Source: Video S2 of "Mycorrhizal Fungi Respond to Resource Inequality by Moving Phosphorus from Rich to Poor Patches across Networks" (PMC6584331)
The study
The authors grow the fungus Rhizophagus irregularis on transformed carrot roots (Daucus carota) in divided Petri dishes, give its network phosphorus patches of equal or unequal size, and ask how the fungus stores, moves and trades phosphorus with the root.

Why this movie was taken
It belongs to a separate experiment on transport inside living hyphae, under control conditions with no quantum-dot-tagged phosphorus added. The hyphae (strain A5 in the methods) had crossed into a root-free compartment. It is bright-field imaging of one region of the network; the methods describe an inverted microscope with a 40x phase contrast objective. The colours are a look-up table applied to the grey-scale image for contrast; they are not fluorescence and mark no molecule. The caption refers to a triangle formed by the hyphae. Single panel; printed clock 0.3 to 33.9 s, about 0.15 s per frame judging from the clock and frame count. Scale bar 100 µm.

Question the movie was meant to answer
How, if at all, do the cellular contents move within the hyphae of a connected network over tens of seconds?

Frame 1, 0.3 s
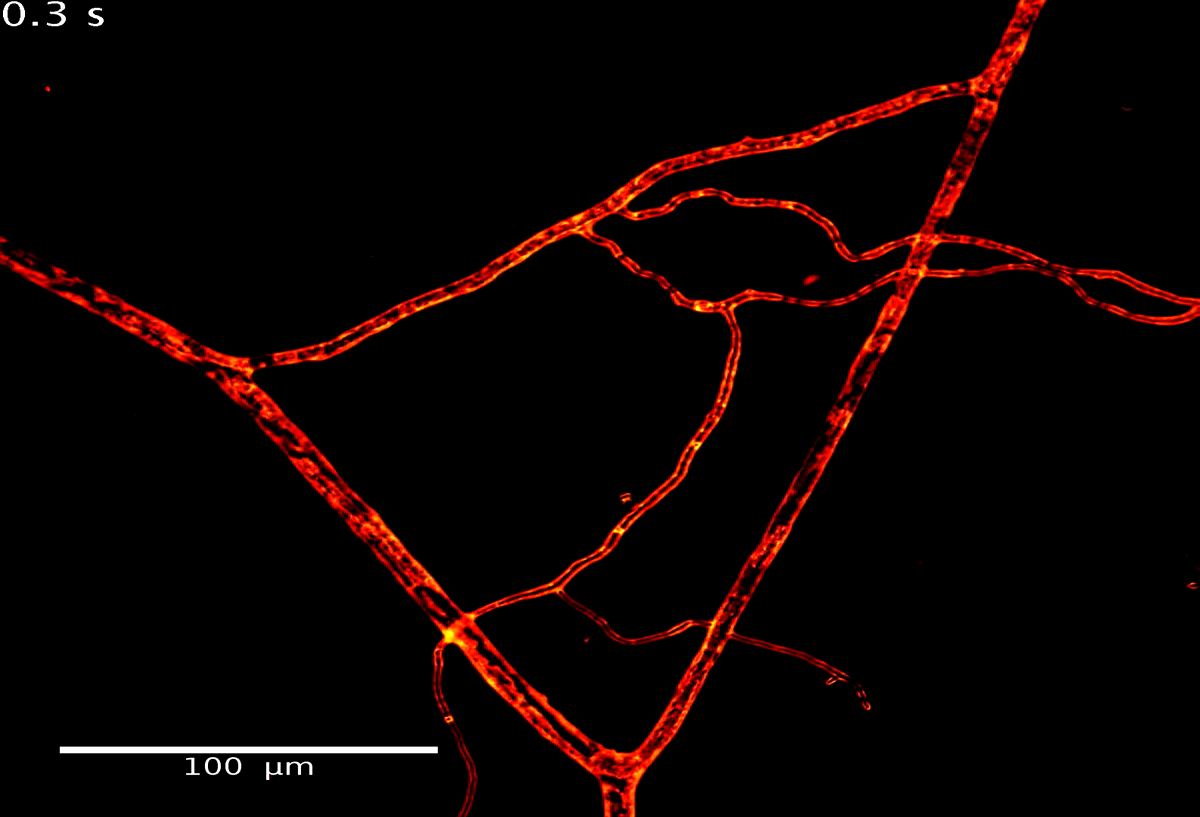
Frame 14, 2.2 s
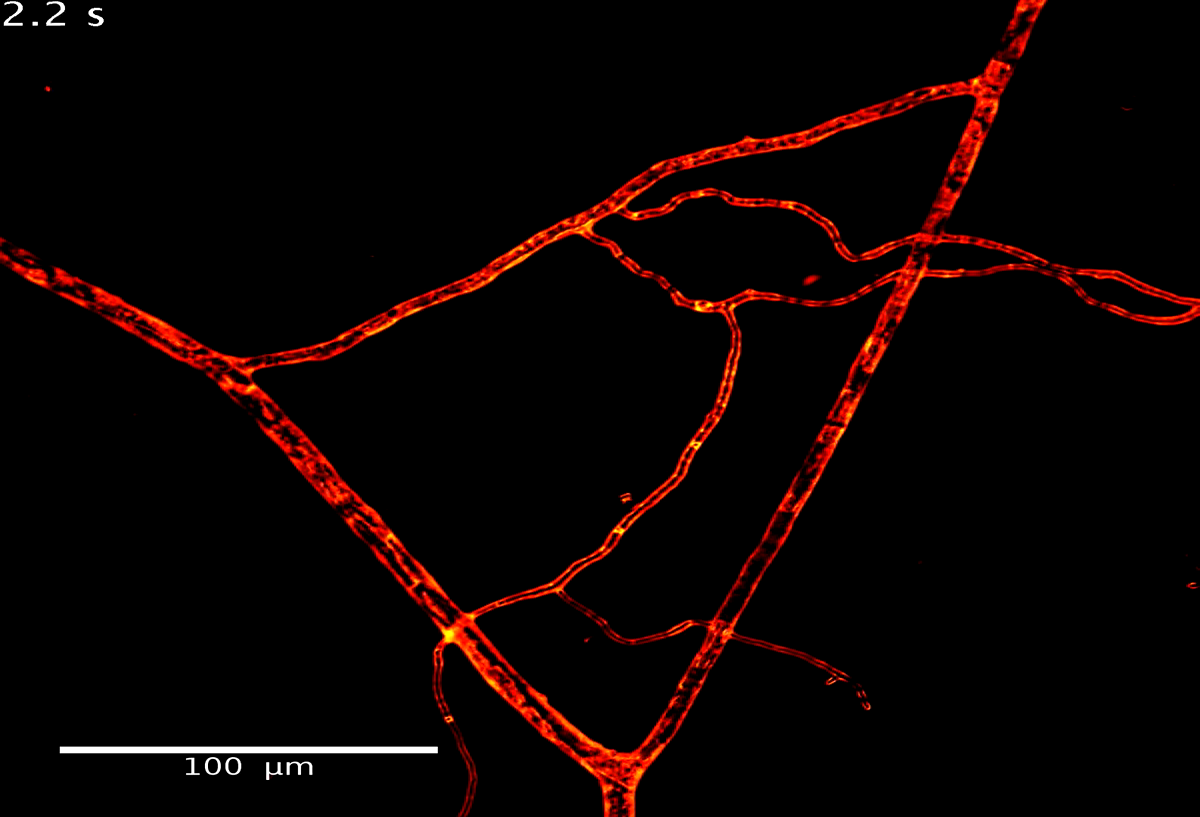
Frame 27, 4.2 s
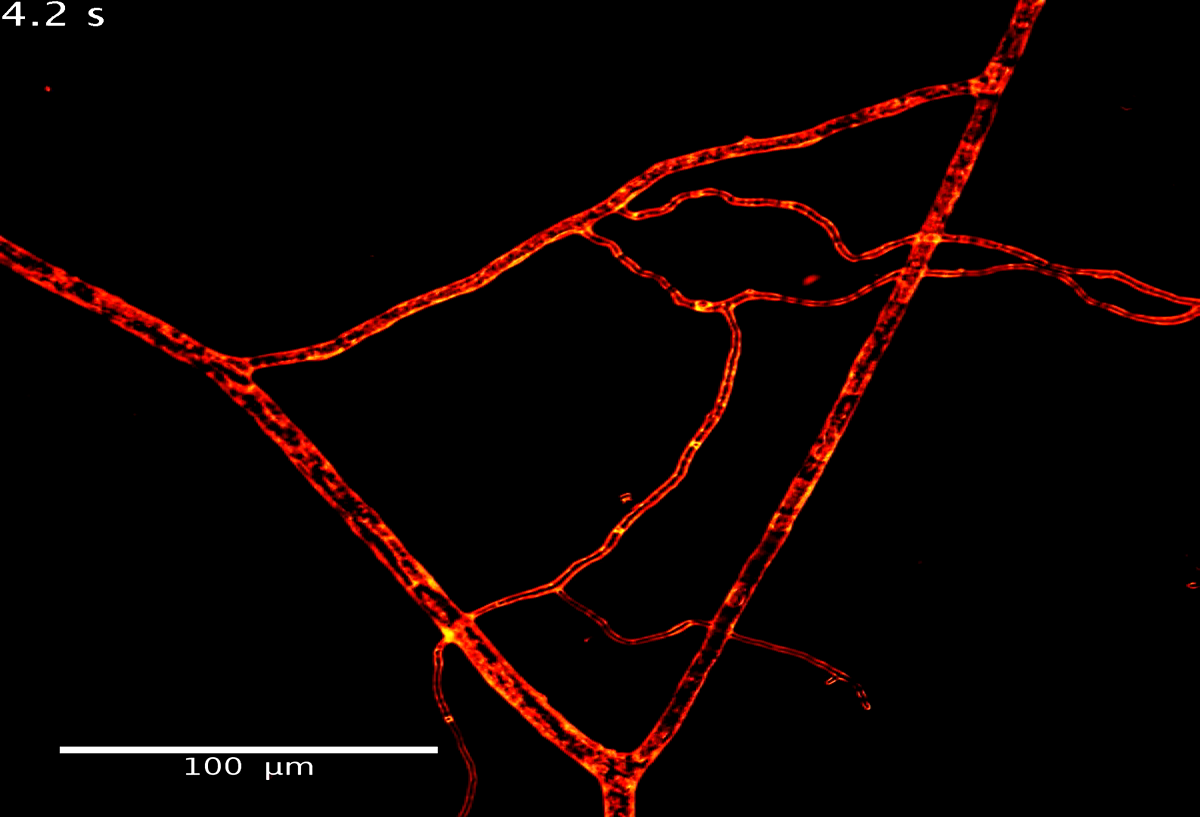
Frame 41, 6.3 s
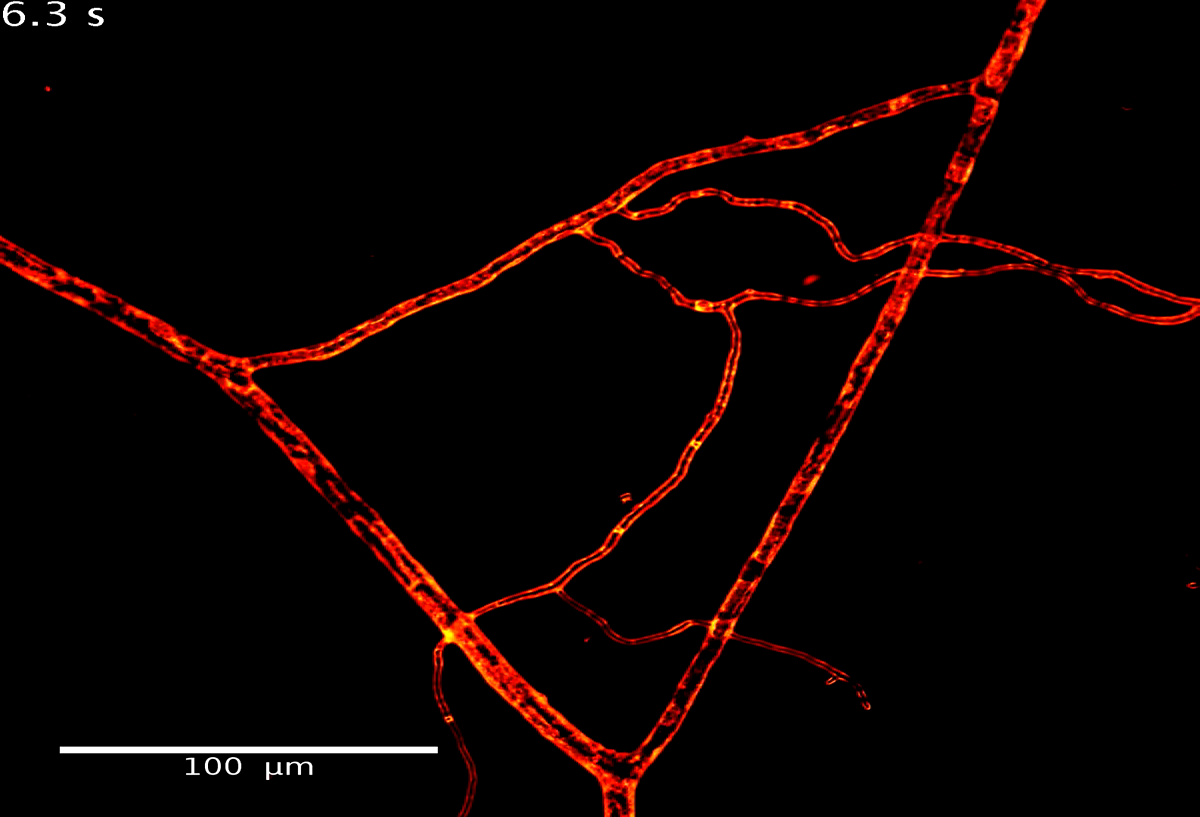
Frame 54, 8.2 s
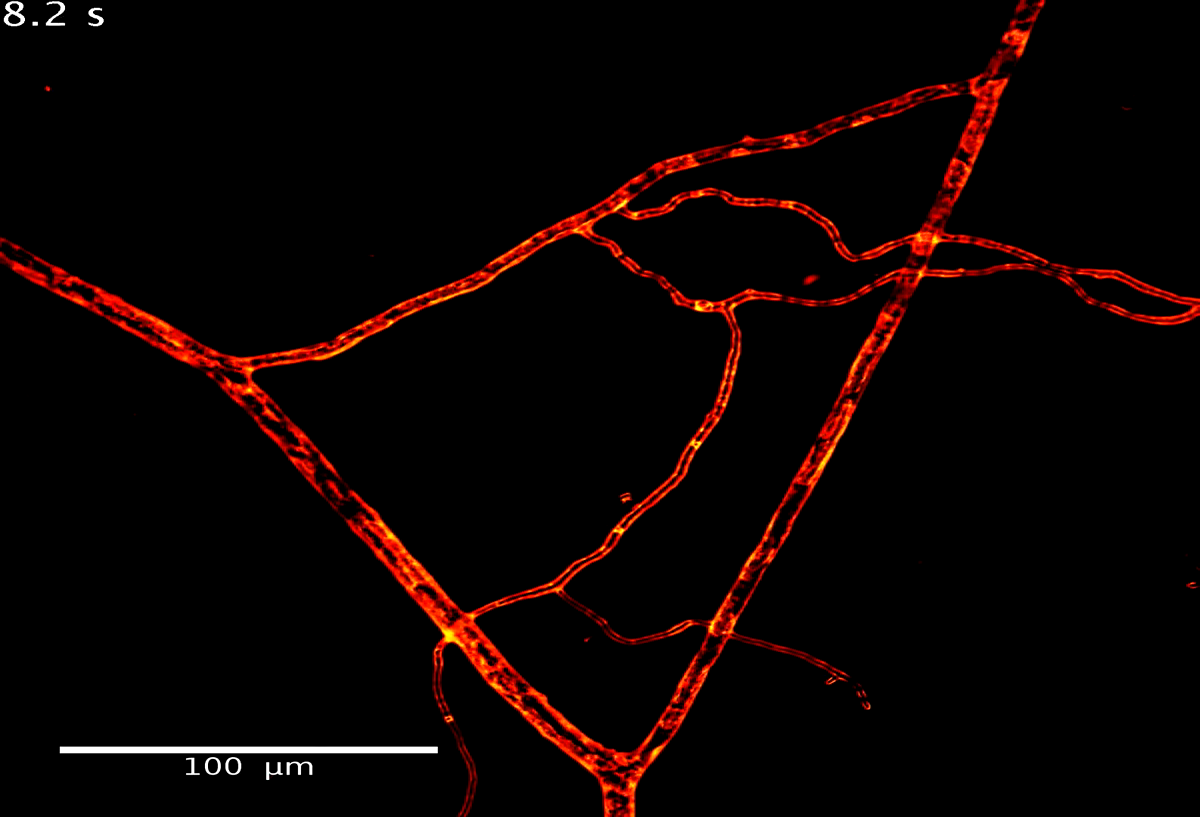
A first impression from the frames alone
The moving column keeps flat, sharp cross-boundaries and constant gap lengths through long runs and a reversal, so it slides like a plug. Seen: smooth stretches are closed off by sharp, often transverse edges. These edges survive tens of µm of travel. One smooth gap, capped by a bright body, leaves the bridge junction at about 25 s, travels trunkward, turns at about 27.5 s and returns to the junction by about 31 s with similar length (roughly 10 µm by eye) and the same cap. Established: simple laminar flow in a tube moves the centre at twice the mean speed, so a flat boundary should stretch by about the distance travelled. Inference: either the smooth stretches are membrane-bound vacuoles that fill the lumen and slide on a thin cytoplasmic film, or the cytoplasm moves as a gel that slips near the wall. Both change how flow resistance and mixing should be calculated, including the fine-branch estimate in the notes. A train of sealed compartments could carry phosphorus with little mixing.

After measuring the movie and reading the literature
Fungal cell contents slide almost like a plug
Inside one thread of a mycorrhizal fungus, most of the width of the contents moves at nearly one speed, more like a train in a tunnel than water in a pipe, while some particles near one wall go the other way.

Two limits first. Nothing in this movie labels membranes or cytoskeleton, so the cause is untested. And one strict test went against simple rigidity.

The right-hand hypha is a tube about 6 µm wide whose contents alternate between granular stretches and smooth dark ones with sharp ends. I straightened it and measured motion at each distance from the centre. In the stretch below the bridge junction, material two thirds of the way to the outer edge kept pace with the centre in 4 of 4 movement windows (0.97-1.03). In the middle stretch this held on one side in 4 of 4 and on the other in 3 of 4. In the lowest stretch it held in 0 of 4 at the longer lag, where the centreline was also poorest. Synthetic pipe flow gives 0.38-0.50, strong shear-thinning about 0.73.

I then followed patches by their centre and asked whether the wall bands had stayed level, lagged as in pipe flow, or shifted the mirror way. After 19 µm or more, level won in 115 of 142 bands and pipe flow in 14. Synthetic pipe flow gave level in 1 of 28; synthetic plugs 28 of 28. Synthetic shear-thinning gave 22 of 28, so this test rejects a parabola but not strong shear-thinning. When the wall shift was searched freely, only 6 of 34 patches passed on both sides. The contents rearrange as they travel.

The gap named by the first reader goes out and back, 11-15 µm long, with an edge flat to about 1 µm. That is one gap, and its recovery on return is weak evidence, because slow viscous flow also undoes itself.

The column is not a sealed train. Near one wall, particles move toward the junction while the core runs the other way, standing above false signal in 5 of 10 tests during downward runs. Whether they keep their direction during core reversals cannot be told, because the core then moves the same way.

In the other movie, 1 of 3 branches clearly shows a one-speed core with abrupt margins, one partly and one not.

The source paper reports reversal, bidirectional motion and pooled speeds, but I found no profile across the hypha. The nearest opened paper, PMC11882455, tracks flow along one-pixel lines. What remains new is the blunt profile in this hypha. Blunt streaming is recalled for other organisms, so this is a new case of a known kind. A vacuole dye, fast confocal sections and an actin inhibitor would decide the mechanism.

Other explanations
1. Poiseuille flow. Against: predicts 0.38-0.50 at ±8 px, found 0.97-1.03 in 4 of 4 windows of stretch A; wins 14 of 142 bands, where synthetic Poiseuille wins 23 of 28. About 3%.
2. Strong shear-thinning without slip (n about 0.3 or lower). For: the travel test cannot exclude it. Against: predicts about 0.73 at ±8, found about 1.0 in stretch A and on one side of B. About 25-30%; a very low index merges with a plug.
3. Projection artefact. Against: synthetic tubes blurred through full depth keep their parabola. Phase-contrast halos were not modelled. About 4%.
4. Stokes reversibility restores the gap. For: any slow viscous flow un-stretches, so the returning shape alone proves nothing. Against as a full account: the profile is flat within one-way windows and the edge is flat at the turn.
5. Lumen-filling vacuoles impose the flat profile. For: sharp box-like dark compartments. Not tested here; about 35%.
6. Opposite near-wall traffic is backflow past the plug rather than motor-driven. Not excluded: the windows that would decide are uninformative.

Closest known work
Nearest opened: PMC11882455 (Nature 2025, passages). Same fungus, about 100,000 flow trajectories from one-pixel-wide kymographs, antiparallel flow in most videos. Same: opposite traffic in one hypha is known. Left as new: the speed profile across the hypha and the flat moving edges, not found in the passages read.
PMC6584331 (source, opened): reversal and bidirectional transport in this hypha; no cross profile found.
PMC10964749 (passages): cytoplasmic retraction and septa in R. irregularis; no flow profile in the passages seen.
PMC2694278 (opened): Neurospora streaming to 60 µm/s; its 'plug' is a septal plug.
PMC6775453 (not opened; opening seen): oomycete nuclei dragged passively or actively rerouted.
From memory, untested: blunt profiles in Physarum; tubular vacuoles in Gigaspora.

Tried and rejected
Whole-strip long-lag correlation: scattered. First centreline off in the lower stretches, re-fitted, but only 43% of positions gave a clean width, which may explain stretch C. Followed patches with overlapping starts: not relied on. Free wall-shift search: 6 of 34 pass, and its Poiseuille control gave only 1 usable patch; replaced by the three-way comparison. First gap tracker jumped edges. My earlier statement that the near-wall tracks keep direction through pause and reversals is withdrawn. Volume conservation as the cause of gap shortening: width near the junction not measurable. Other hyphae of the main movie show flat centres in some windows and mixed rows in others; not counted as support.

